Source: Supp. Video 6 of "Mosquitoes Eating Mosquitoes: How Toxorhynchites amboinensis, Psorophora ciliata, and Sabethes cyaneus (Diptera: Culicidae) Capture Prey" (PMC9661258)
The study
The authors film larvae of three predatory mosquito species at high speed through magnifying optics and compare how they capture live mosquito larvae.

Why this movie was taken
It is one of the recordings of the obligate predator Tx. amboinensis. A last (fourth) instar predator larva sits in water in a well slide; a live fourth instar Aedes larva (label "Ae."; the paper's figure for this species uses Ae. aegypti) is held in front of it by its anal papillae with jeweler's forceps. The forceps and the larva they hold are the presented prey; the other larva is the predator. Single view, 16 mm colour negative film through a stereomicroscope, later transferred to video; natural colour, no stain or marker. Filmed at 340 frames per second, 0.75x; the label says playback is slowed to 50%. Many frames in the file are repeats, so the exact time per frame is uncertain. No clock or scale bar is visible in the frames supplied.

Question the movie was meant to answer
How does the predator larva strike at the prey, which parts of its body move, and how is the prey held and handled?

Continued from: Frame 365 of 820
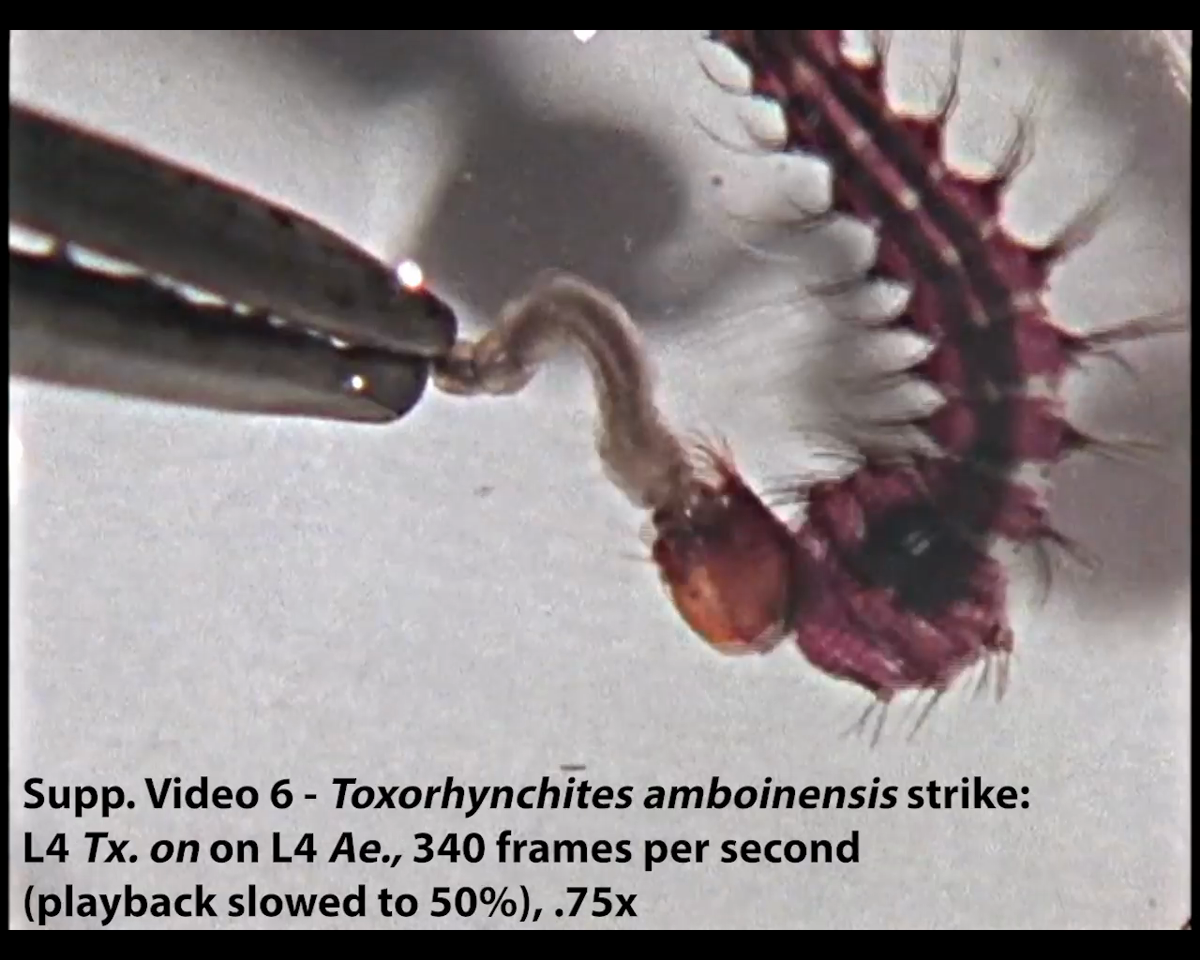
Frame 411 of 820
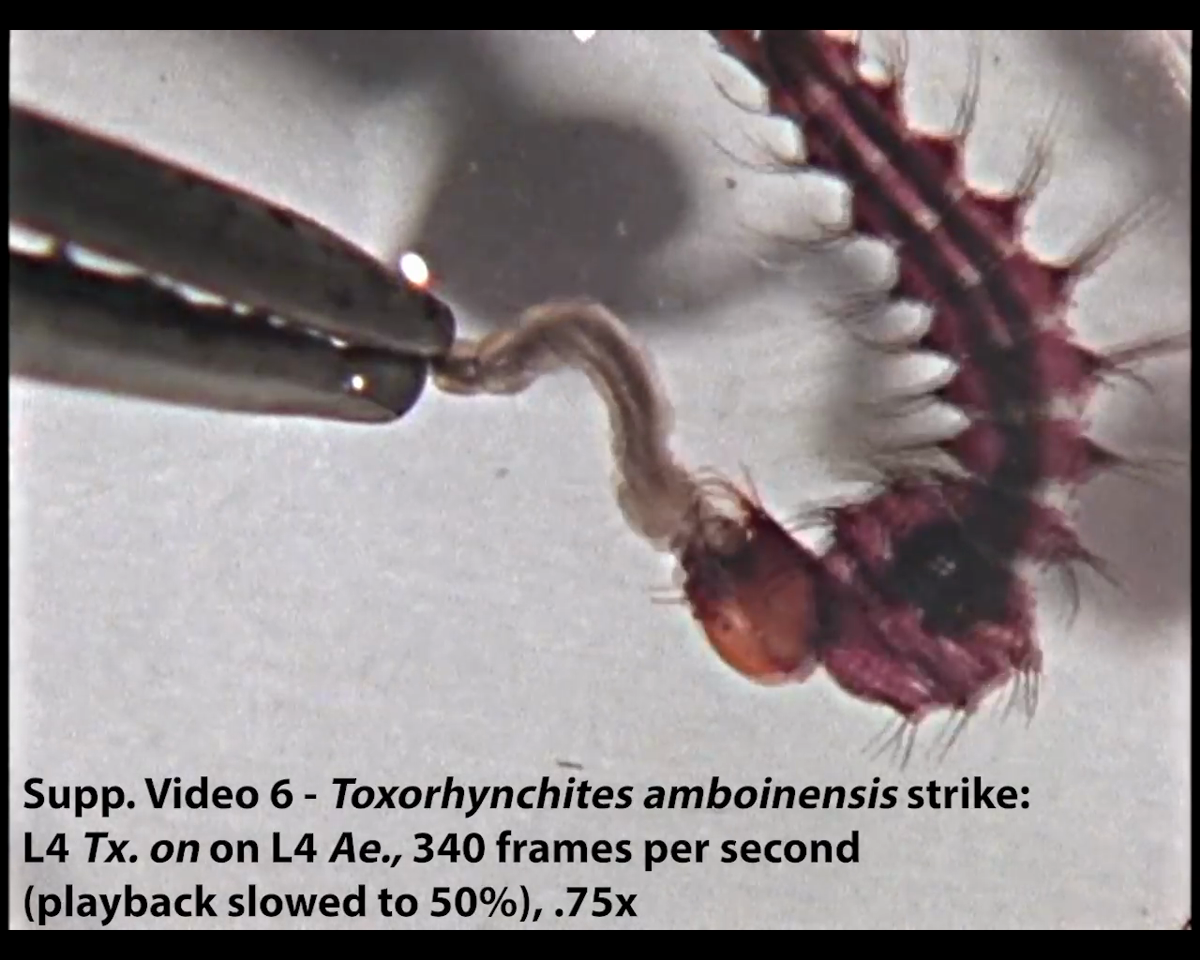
The predator keeps hauling without loosening its grip: head, thorax and front abdomen travel together, almost steadily, farther from the fixed forceps. The force probably arises farther back, where the unseen body may be straightening or pushing, though drift remains possible. The neck stays short, passing the load to the trunk, but it is not locked: the head continues to turn by a few degrees while the thorax keeps its orientation, so neck muscles probably act along with the trunk.

The *Aedes* larva's arch sinks and its held end reaches farther toward the predator, but a clear bend remains. The pull is still mainly unbending a soft body, which probably resists only moderately.

The palatal brush filaments stay curved over the prey's head like hooks, with no stroke, which favours sustained retention. The head stays visible at the mouthparts with no clear further intake, so any mandible bite or feeding remains unseen.

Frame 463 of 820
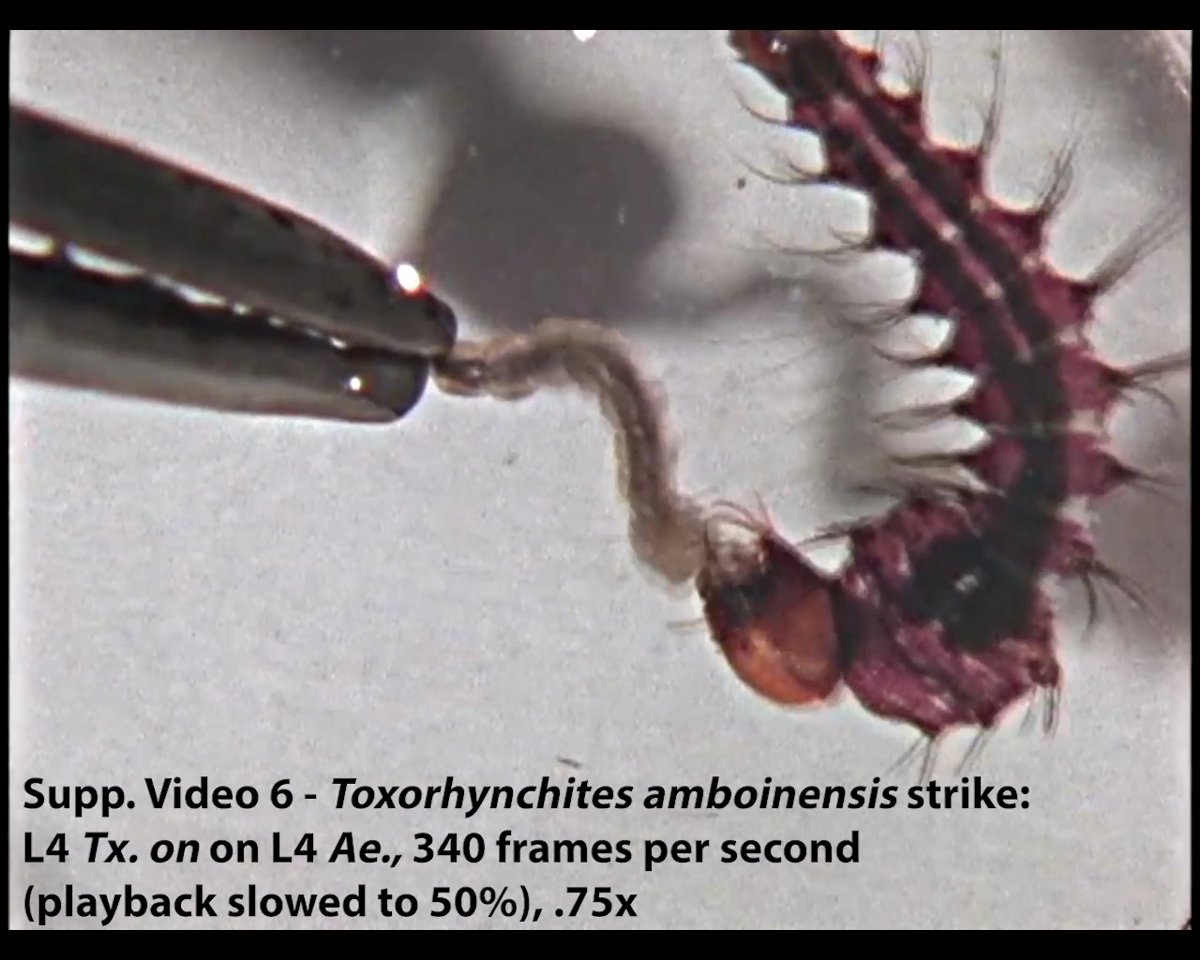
The predator keeps its grip and continues backing away with the catch. Head, thorax and front abdomen still move together, almost evenly, away from the forceps, and the neck stays short. The head also keeps turning, by another 6° or so while the thorax holds its orientation, which carries the mouthparts away from the predator's own abdomen. Sustained trunk effort with a slow neck turn remains likely, though drift is not excluded.

The new change is in the prey. Its hind arch flattens further, but its thorax swings down beside the predator's mouthparts, making the bend between head and thorax sharper. A simple pull should straighten that joint. The turning of the predator's head, which rotates the trapped prey head with it, is the most direct explanation, although slow flexing by the prey or passive folding of a slack body could add to it.

The palatal brush filaments remain arched around the prey's head with little change, so the hold looks static. The prey's rounded head, with its dark eye spot, shows clearly between the mouthparts, with no resolved bite or clear swallowing.

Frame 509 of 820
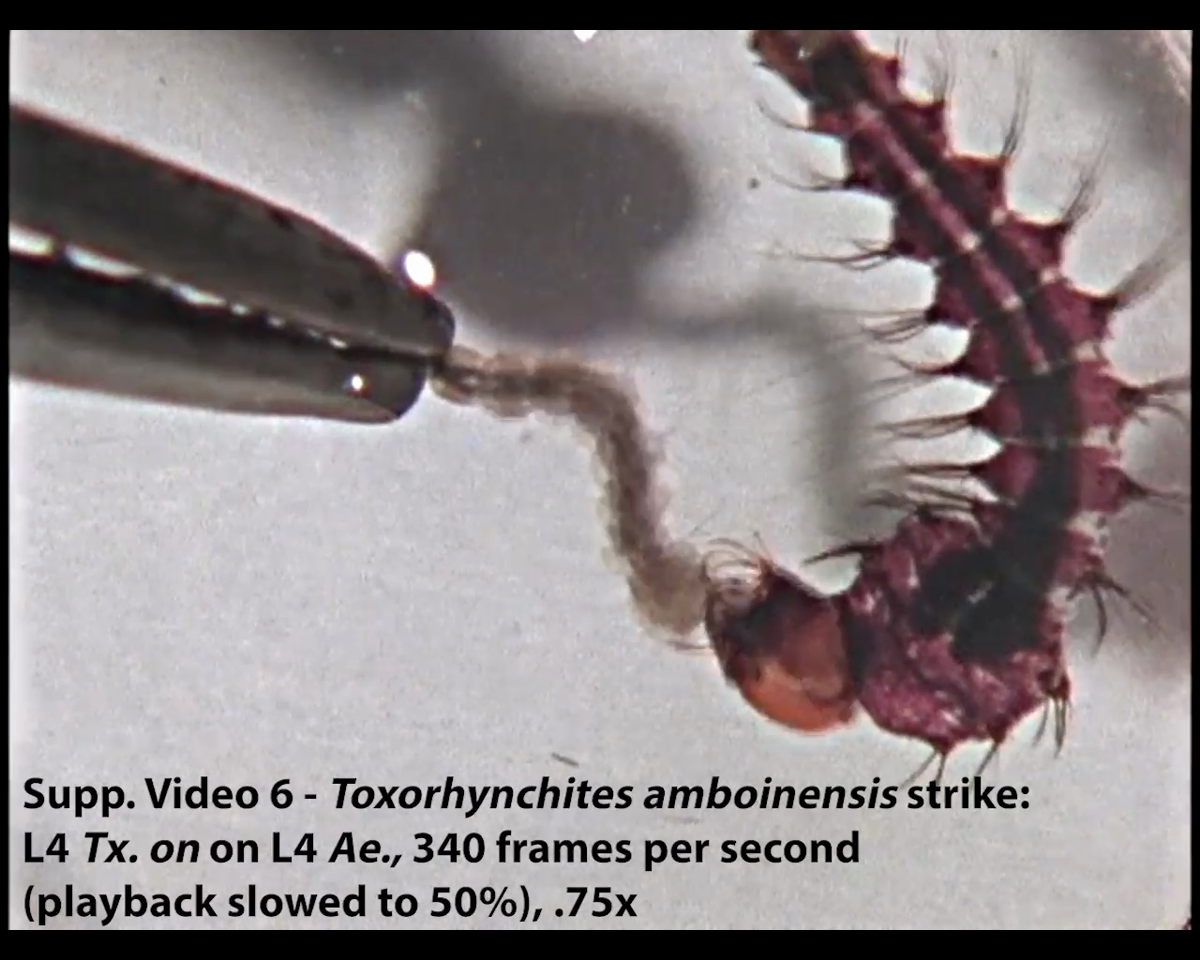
The predator's backward haul is running out while its grip holds. The thorax slows to less than half its earlier pace, but the head keeps moving and turning on the neck, by about another 6°, so the pull passes increasingly from the trunk to the head. Neck muscles probably drive this, with the trunk as a brace.

The palatal brush filaments stay arched over the *Aedes* head in nearly the same form throughout, their tips curling around it. The prey's eye keeps about the same distance from the base of the brush, so the prey is being retained here, not drawn deeper. The mandibles probably share the anchor, but they are hidden.

The prey's held end is now nearly straight, its arch almost gone, while its thorax again sinks beside the mouthparts. That folding fits a trapped head being rotated by the predator, although slow flexing remains possible. No thrashing, bite or wound is visible.

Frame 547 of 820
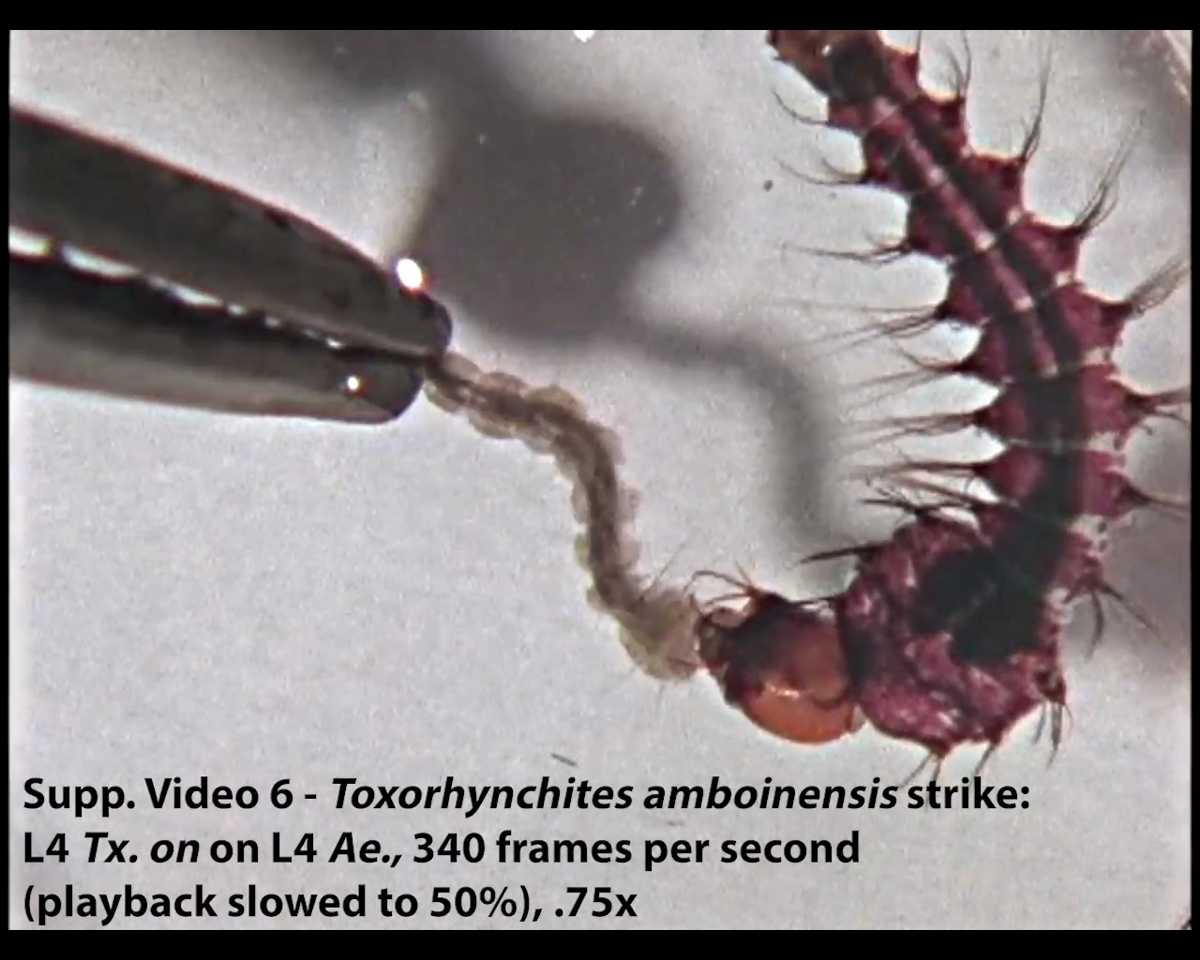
The predator stops hauling with its body and keeps handling the catch with its head. Its thorax comes almost to rest, while the head goes on tipping on the short neck at about the same rate as before, carrying its mouthparts and the gripped *Aedes* head away from its own abdomen. Neck muscles probably drive this turn. The front abdomen swings farther from the prey, pivoting near the almost stationary thorax, so the trunk may be bracing the grip, though drift remains possible.

The predator's eye spot passes out of view as paler parts of the capsule turn toward us, so the head is probably also rolling about its long axis.

The prey's held end tilts from level toward its trapped head and its body becomes straighter, consistent with continued stretch rather than vigorous escape. The palatal brush filaments lie over the prey's head without a stroke; their lower angle follows the turning head. The mandibles remain hidden, and no bite or clear swallowing is visible.

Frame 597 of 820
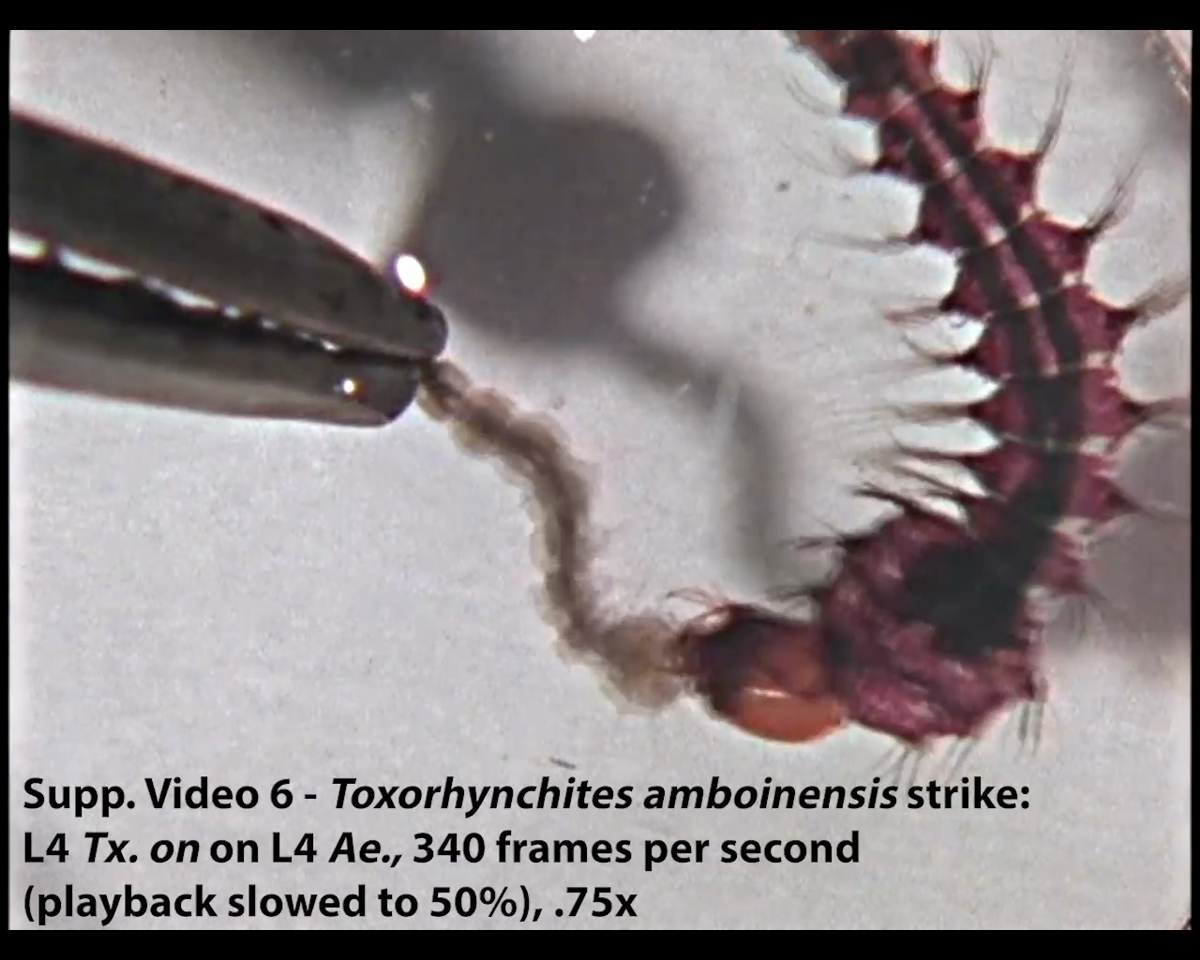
The predator stops gaining ground and swings its catch sideways. The distance from its head to the forceps stays nearly constant, so this is no longer a haul. Its head and thorax begin to move in an arc around the tether, as the farther visible abdomen swings the opposite way and the segments between stay almost in place. The head turns faster than before, about 10° in this interval, mostly on the neck. That looks like active neck and trunk bending that repositions the head, although the tethered prey could also guide this path.

The palatal brush filaments remain extended over the prey, flattening smoothly as the head turns and rolls, with no opening and closing stroke. The rounded *Aedes* head becomes hard to distinguish among the mouthparts, and the prey's thorax now lies close against them. Because its eye keeps much the same distance from the brush base as long as it can be seen, the head is probably being hidden by the predator's roll more than drawn in. The prey's body follows the swing and bends more sharply just behind its thorax, with no clear escape movement; a bite is still unseen.

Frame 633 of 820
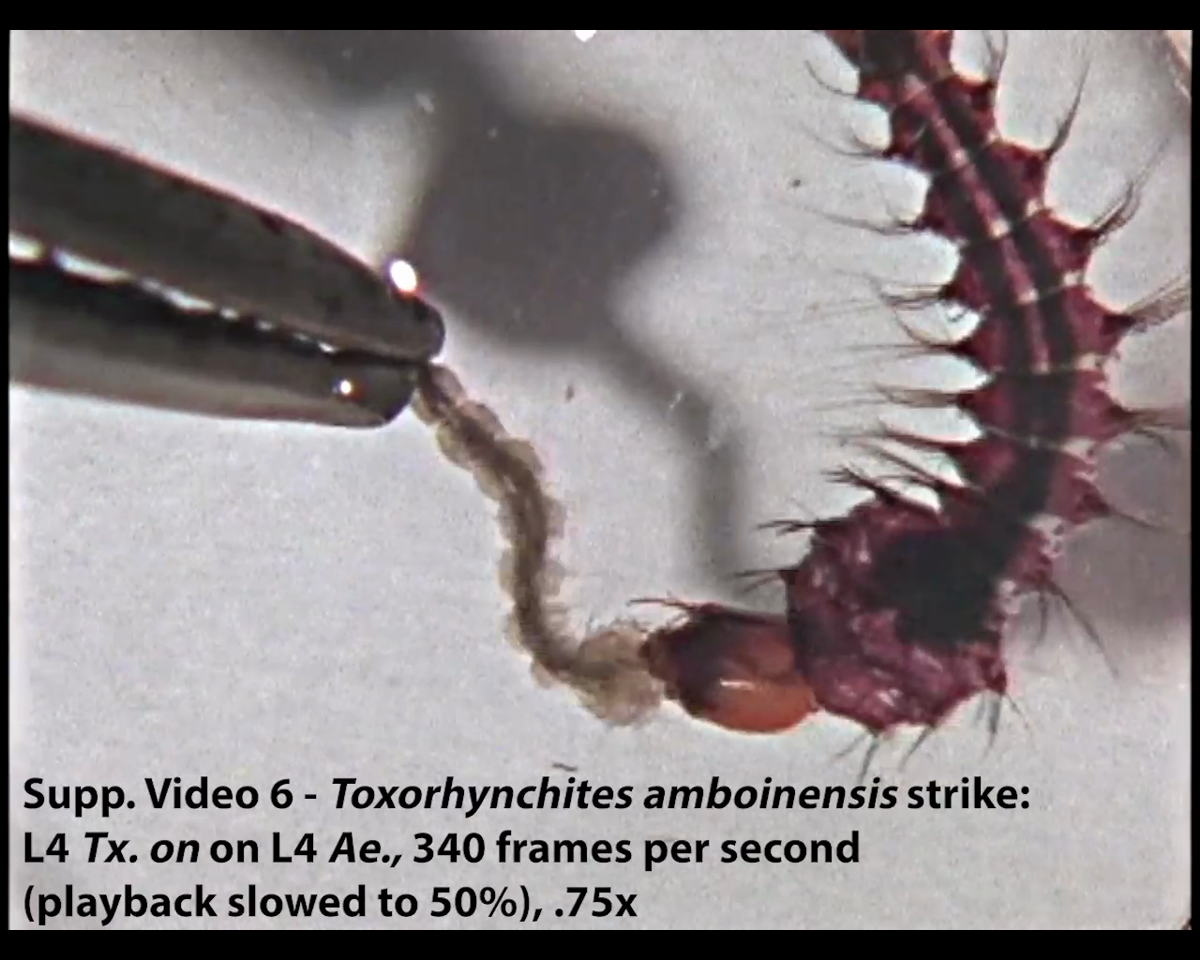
The predator keeps swinging its catch around the tether and no longer strains against it. Its head and thorax drift together toward the forceps' side, the farther abdomen moves the opposite way, and the segments between act as a pivot. The mouthparts come several per cent closer to the forceps, so tension on the prey is beginning to ease. This slow, opposed motion fits continued trunk bending, although a floating body turning on its tethered catch would look similar.

The longest palatal brush filament stays stretched forward over the prey throughout, while the others flatten against the turning head, so the brush is holding rather than stroking. The *Aedes* thorax remains pressed to the mouthparts, its head still indistinct, with no sign that more prey is taken in; hidden mandibles probably carry the hold. The prey's abdomen hangs more steeply from the forceps and stays sharply bent behind the thorax, mostly following the predator, with no visible struggle or wound.

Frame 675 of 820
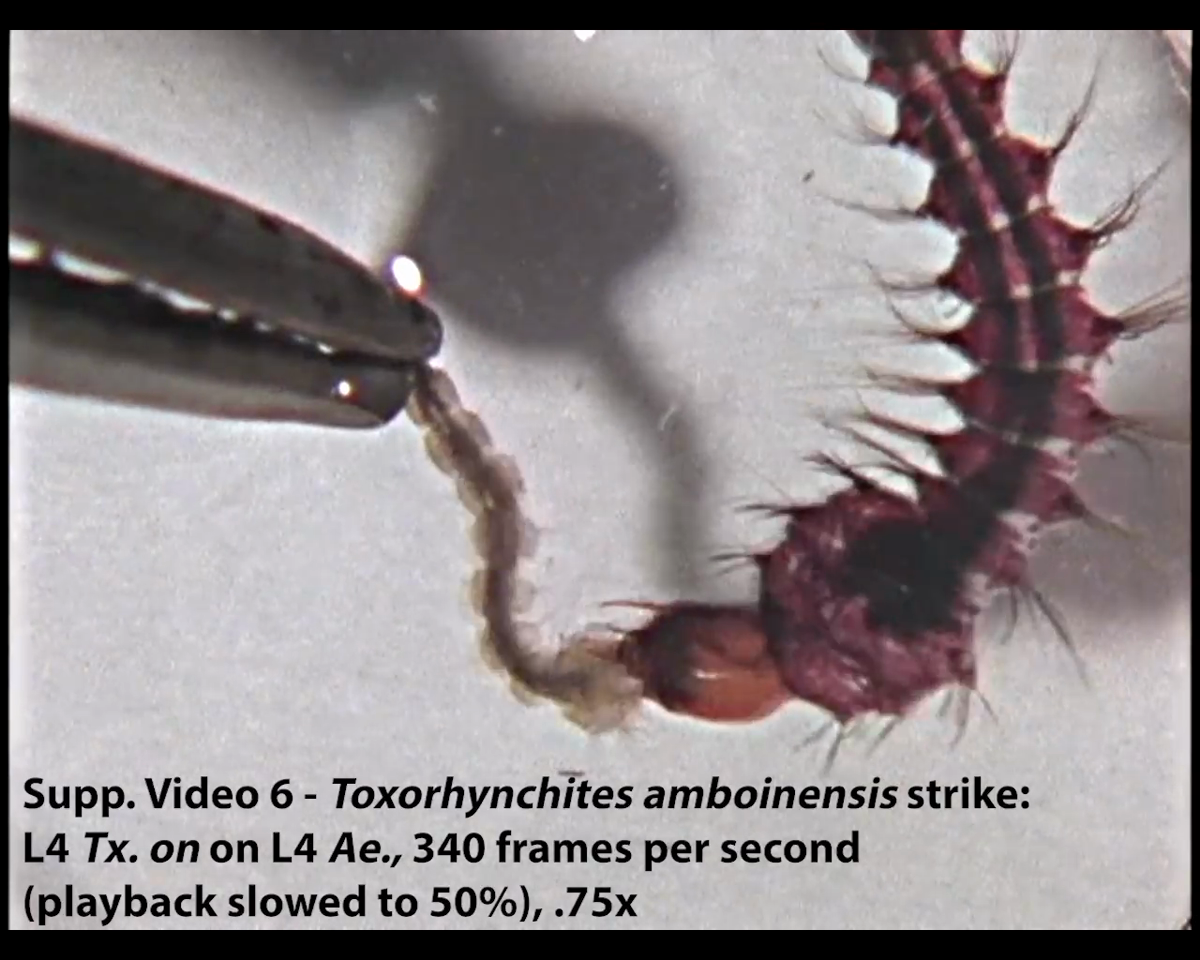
The predator holds its catch while its body continues the slow swing around the tether. Its head and thorax move together toward the forceps' side and the farthest visible abdomen shifts slightly the other way, so trunk bending remains likely, though pivoting on the trapped prey could look similar. The neck stays short. The mouthparts end closer to the forceps again, so the predator continues to ease tension on the prey.

One long palatal brush filament stays stretched forward over the prey, without a fold-and-spread stroke, and the hidden mandibles probably carry most of the hold. By the end, a small tan projection overlaps the near edge of the *Aedes* thorax; it could be a brush, a mandible or part of the prey. The thorax goes no clearly deeper, and the prey's abdomen mostly follows the swing, still bent behind the thorax, with no vigorous struggle.

